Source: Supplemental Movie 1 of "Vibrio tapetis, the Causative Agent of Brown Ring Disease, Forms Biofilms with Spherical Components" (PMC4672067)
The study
The authors grow V. tapetis, a marine bacterium that causes Brown Ring Disease in the Manila clam, on glass in flow cells. They compare strains and culture conditions using confocal and electron microscopy.

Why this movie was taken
It follows the early hours of strain CECT4600, the wild-type type strain, isolated from a diseased Manila clam; a companion movie shows strain LP2, from a wrasse. In the standard protocol, diluted bacteria are left on a glass coverslip for 2 h without flow, then Zobell medium (3% sea salts) flows at 2.5 ml/h at 18°C. Single greyscale panel; the text calls it light microscopy, the caption says a confocal microscope was used. No stain or fluorescent marker is mentioned for it. One image every 10 min; about 52 min of experiment per second of movie. The printed clock runs from 0 to 69600 s (about 19.3 h), although the caption says first 18 h. Whether zero is before or after the attachment step is not stated. No scale bar; z is printed as 0.000 in the first and last frames.

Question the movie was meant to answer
How do the bacteria on the glass behave over time, do they move across the surface, and does their number or arrangement change?

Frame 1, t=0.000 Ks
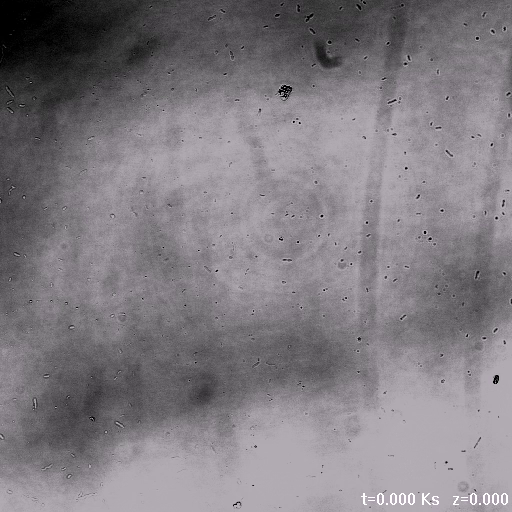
The system is a young population of *Vibrio tapetis* settling on glass, a simple stand-in for the surfaces this pathogen colonises in the Manila clam. The bacterium is a Gram-negative rod, and vibrios generally swim with polar flagella. In other vibrios, flagella and pili help cells make a first, reversible contact. Some cells then anchor and divide, and secreted polysaccharide, protein and DNA bind the offspring into a biofilm. Flowing medium brings nutrients and carries off loosely held cells, so the population on the glass reflects arrival, growth, movement and detachment together. The movie asks how these play out for wild-type CECT4600, although images 10 min apart will miss fast swimming.

At clock zero the cells are sparse and mostly solitary, with wide bare glass between them, so no biofilm is established here. Short rods lie flat in many orientations, with no obvious common alignment to flow. A few longer or paired forms are probably cells close to division. The many dots could be rods standing on one pole, very short cells or debris; without a stain, refraction alone cannot separate these. One compact clump near the top may be aggregated bacteria or carried-over material. A single frame cannot show which cells are firmly attached, motile or alive.

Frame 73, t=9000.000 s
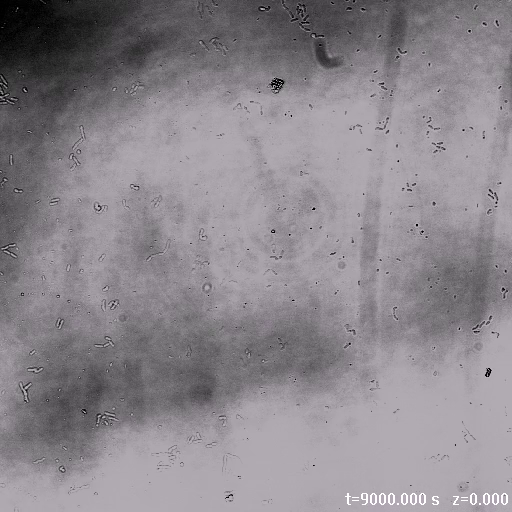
Attached *V. tapetis* have switched from occupying the glass to multiplying on it. Several lone rods from the start can be followed in place. Each lengthens into a pair or bent chain, and by 9000 s many sites hold small groups of about two to six cells, roughly one to two doublings in 2.5 h. Daughters stay end to end, bend into Vs or lie side by side, probably because they remain joined or adherent after division and pivot at the new poles as growth pushes them. Matrix may help, but is not visible.

These founders do not travel: their small displacement matches that of the whole field. Cells are exchanged with the medium in both directions. One rod near the right edge disappears between 3000 and 3600 s, by detachment or swimming off, and another appears near the left edge at 8400 s and is still there at 9000 s. Some dots are living cells: a round one near the right edge becomes two-lobed by about 5400 s and a joined pair by 9000 s, so it was probably a rod standing on end. The compact clump and other dots show no growth, so they are probably debris or inactive cells. Changing focus makes total counts unreliable, and bare glass still separates the microcolonies.

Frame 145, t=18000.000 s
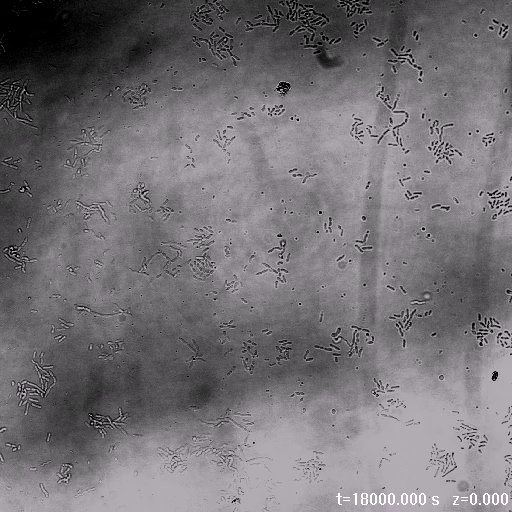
Attached *V. tapetis* are now multiplying steadily, and growth in place is turning founders into microcolonies. The group near the right edge grows from about five rods to more than twenty, and a founder's group above it from about six to about twenty-seven: two or slightly more doublings in 2.5 h, or about 65–75 min each. A bent chain nearer the centre becomes a fan of about a dozen. Sharper focus after about 10,200 s exaggerates the rise elsewhere, but groups followed individually keep enlarging through 18,000 s.

Offspring stay around their founders and spread mainly sideways, as branching chains, parallel files and loose rosettes. Many sit slightly apart, so elongation alone may not place them; pivoting, short sliding or unseen matrix could contribute. A few long, thin or curved forms suggest delayed division or separation.

Not all founders started together. A dot-like cell toward the right, unchanged for the first 2.5 h, elongates from about 10,800 s and is a bent pair by 18,000 s, while most dots still do not multiply. Single rods also appear on bare glass toward the upper right at 16,800 and 18,000 s, either settling from the medium or shed by colonies nearby. Neighbouring colonies begin to meet, but bare glass remains.

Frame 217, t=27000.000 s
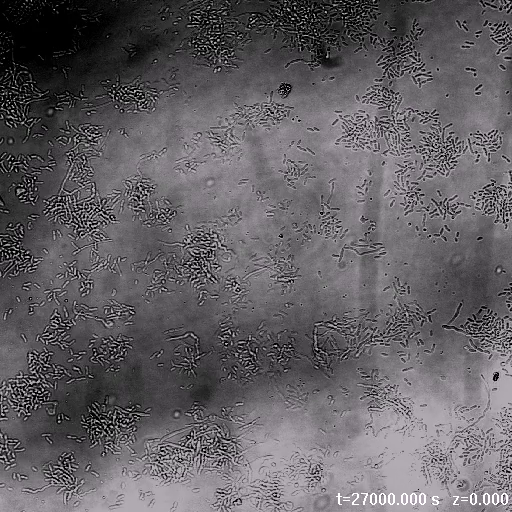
Microcolonies of *V. tapetis* are now merging into a patchy network, with growth still outpacing visible loss. The right-edge group goes from just over twenty rods to roughly a hundred, about two more doublings, so crowding has not obviously slowed it. Right of the lower centre, branching chains arch into an open loop by about 21,000 s. Rods and threads grow across it, but at 27,000 s it is still partly open, while its arms reach the colonies on both sides. Because the founders hardly move, this merging comes mainly from growth. Rods in the densest groups now seem to overlap, hinting at a second layer, though one focal plane cannot prove it.

Some lineages do not separate normally. At lower right, a thread three or four rods long by 19,800 s more than doubles its visible length between 21,000 and 24,600 s, about the pace of division elsewhere, so it is growing without separating. It then swings and bends, so it is flexible and only partly anchored. Blocked division or unseparated daughters could produce it; septa are not resolved. Another chain juts from the right-edge colony between 24,600 and 25,200 s, too suddenly for growth, so it probably swung out of the colony.

More solitary rods lie between colonies. One that appeared at 18,000 s has divided by 21,600 s, so such cells can found groups of their own. The compact clump still does not grow.

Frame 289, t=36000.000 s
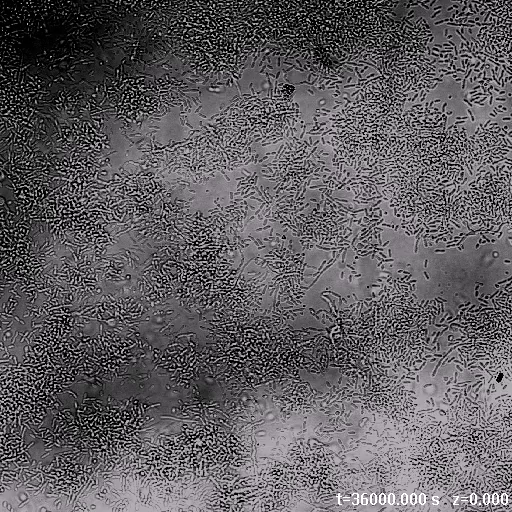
*V. tapetis* is closing the gaps between microcolonies and approaching a continuous cell layer. The patchy network of 27,000 s now covers most of the glass, a change compatible with about two further doublings, although crowding prevents counting. Colonies advance at their edges, and late founders fill the spaces between them: at upper right, a few separate rods at 27,000 s become loose groups by about 33,000 s.

The gap right of centre shows how such founders arrive. One rod appears there by 33,600 s, and two more at 34,200 and 34,800 s, well away from any colony edge. The first lengthens and divides where it sits; the other two hold their places. Cells therefore seem to settle from the medium rather than crawl in. Settling is sparse, since the gap stays nearly bare.

Dense areas have become a tight speckle of overlapping rods, strengthening the case for stacking, but thickness and matrix remain unmeasured. Blurred rings over the gap never stay in place between images, so they are probably cells or other bodies drifting above the focal plane.

Chains buckle as neighbours grow: the open loop collapses into a knot by about 30,000 s, while the right-edge colony's projecting chain curls into a ring by 28,200 s. Growth pressure, flow and adhesion could all contribute. The compact clump remains unchanged as bacteria close around it.

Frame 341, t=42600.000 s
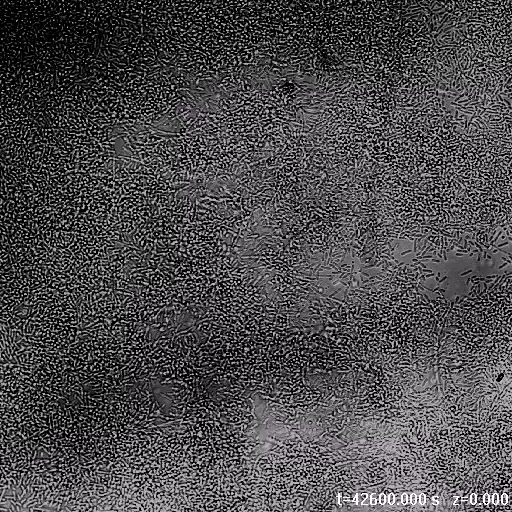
*V. tapetis* has now closed most of the remaining glass and formed a nearly continuous carpet, so surface coverage no longer measures growth well. Gaps at upper left shrink step by step from their margins between 36,000 and 42,600 s, as expected if dividing cells push their neighbours into free space. Rods beside the last openings lie flat, often in parallel files or fans, while crowded areas form a fine speckle. Stacked or tilted cells would produce that texture; in *V. cholerae*, crowded cells in the colony core tilt or stand upright [PMC8599862], but this view cannot establish it here.

The large gap right of centre also fills from within. New rods appear away from its edge, near the middle at 37,200 s and again at 42,000 s, and the later one is still there at 42,600 s. Pushing cannot place them. Other work reports no swarming or twitching by this strain on glass, citing time-lapse from this study [PMC6313714], so release and reattachment, or arrival from upstream, is more likely than crawling.

Long threads shift and lengthen along the upper-left gap and still border its last openings at 42,600 s. The compact clump stays in place as a dark, distinct body while rods pack around it.

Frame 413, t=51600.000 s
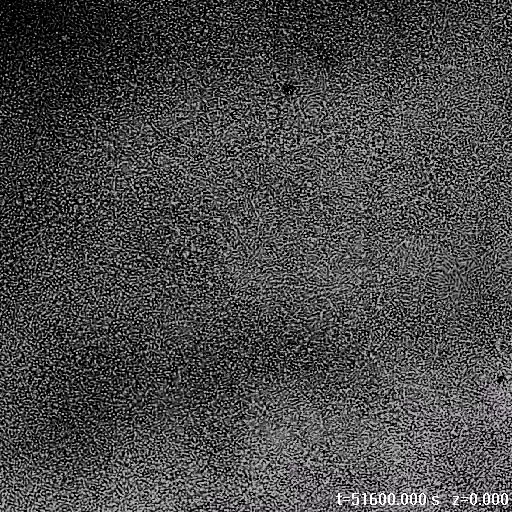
*V. tapetis* has finished covering the glass, so growth now has little sideways room: further offspring must stack upward, pack tighter or leave in the flow. Most small gaps fill by about 46,800 s, and the threads beside them can no longer be told apart by about 48,000 s. The large gap right of centre shrinks from its margins while its own rods multiply: the cell that settled near its middle divides by about 43,800 s. Only traces of glass are left at 49,800 s and none by 51,600 s. That pace fits continued division at something like the earlier rate, plus inward pushing, though arriving cells could contribute.

The last-filled patch is a whorl of flat, parallel rods, as expected when growing rods jam together and align with their neighbours. Elsewhere the carpet is a fine, nearly uniform speckle, compatible with stacked or tilted cells, but one focal plane cannot resolve layers. No bare areas reopen, so there is no sign of large-scale dispersal, although cells shed from above would go unseen.

The compact clump at upper centre persists as a dark body surrounded by cells, less contrasted than before, probably because bacteria now lie around or over it.

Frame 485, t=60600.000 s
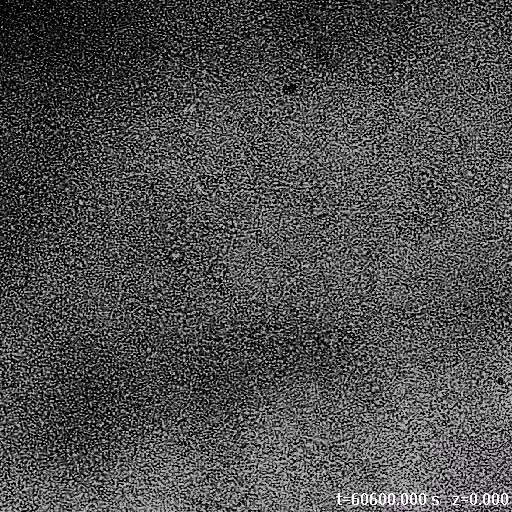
The *V. tapetis* carpet now stays closed while its cells continue to rearrange. The whorl of flat, parallel rods that filled the last gap loses its order gradually: short parallel files are still visible at about 55,000–56,000 s, but by 60,600 s the patch matches the fine, short-grained speckle around it. Continued division probably breaks up the aligned files by wedging in, tilting or overlying rods, although varying focus could also hide them.

The same turnover runs through the whole carpet. Its local pattern is partly recognisable after 10 min but essentially lost within about an hour, close to one earlier doubling time, so the cells are probably not locked in place.

At the earlier pace, 9,000 s would roughly quadruple the population. A full surface cannot hold that, so the cells must be stacking, leaving in the flow or growing more slowly. In other biofilms, falling oxygen and nutrients slow the deeper cells, but thickness and growth rate are not measurable here.

No holes open, and the two dark bodies, at upper centre and the right edge, keep their places. The basal layer has therefore not peeled away, though shedding from above would be invisible.

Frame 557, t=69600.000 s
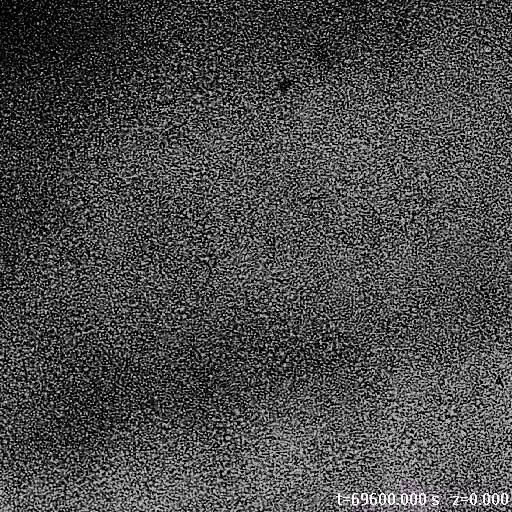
The *V. tapetis* carpet persists through the last 2.5 h without opening a hole, so this wild-type strain shows no large-scale dispersal by 19.3 h. The view could have shown one: in the companion movie, strain LP2's layer opens into wide gaps between dense masses by about 15 h.

The speckle keeps its fine, short-grained texture, but its local pattern still changes, fading step by step over 10 to 40 min. Image noise would erase it at once, so cells are probably still growing, shifting or being replaced, although drifting focus could contribute. Successive images resemble each other somewhat more than when the last gaps closed, which may mean that crowding or slower growth is damping the rearrangement. This plateau marks the limit of what the view can measure, not necessarily the end of growth: offspring may still be stacking or leaving in the flow.

The two dark bodies stay in place with little overall change, so the layer around them is neither peeling off nor clearly burying them.

Across the movie, founders stayed put and multiplied into microcolonies, which merged into a confluent layer mainly by local growth, with scattered later arrivals that founded new groups. Whether it is a thick, matrix-bound biofilm needs depth sections and matrix staining.

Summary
Attached *V. tapetis* colonised the glass mainly by dividing where they sat. At clock zero, sparse rods lay apart on bare glass. By 9000 s many founders had become groups of two to six cells, and by 18,000 s these were branching microcolonies. Colonies followed individually doubled about every 65–75 min, one of them until roughly 27,000 s. Growing colonies then merged into a patchy network, covered most of the glass by 36,000 s, and closed the last large gap by 51,600 s.

Daughters stayed near their founders, probably through adhesion and incomplete separation, while elongation pushed neighbours outward. Some founders started late, and single rods that appeared on bare glass divided there and founded new groups. After closure, the carpet kept a fine speckle and opened no holes through 69,600 s, whereas strain LP2's layer in the companion movie broke into wide gaps by about 15 h. Its local pattern still turned over within about an hour. Further offspring must have stacked, packed tighter or left in the flow, unless growth slowed. In other vibrios, secreted matrix holds such populations together; here matrix and thickness were not visible.

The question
The movie answers this largely for number and arrangement, and partly for movement. Solitary rods at 0 s become microcolonies at 18,000 s, a nearly merged network at 36,000 s and a confluent carpet at 51,600 s, still closed at 69,600 s. Founders followed early on stay put, so local growth explains most of the spread. Cells also leave and arrive: one rod was gone by 3600 s, and others appeared at 8400 s, 16,800 s and later. Rods that appeared in the right-hand gap mostly held their places or divided there, which favours settling over crawling and agrees with a later report of no swarming or twitching on glass, citing time-lapse from this study [PMC6313714]. Images 10 min apart cannot exclude brief movements or show where arrivals came from. After confluence, cell number and thickness cannot be judged.

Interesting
1. Some lineages grew as long, flexible threads, from about 19,800 s. One more than doubled its visible length in an hour, so growth continued while separation failed or division was blocked. The threads are clear, the cause is not. Membrane and DNA stains would show septa and nucleoids; faster imaging would show whether flow bends the threads.

2. Single rods landed in the last large gap (33,600–42,000 s), and some visibly divided there. Colonies may seed nearby glass by release and reattachment, or cells may come from upstream; I am moderately confident that they settled rather than crawled. Imaging every few seconds, mixed fluorescent lineages and flagellar or pilus mutants would separate these routes.

3. The last gap filled with a whorl of parallel rods (51,600 s), which faded over more than an hour and matched the speckle by 60,600 s. Crowding may first align flat cells, then tilt or bury them. The whorl is clear; reorientation is tentative because one focal plane cannot separate tilting from overgrowth. Confocal stacks of fluorescent cells would measure tilt and layers, and matrix staining would test adhesion's role.

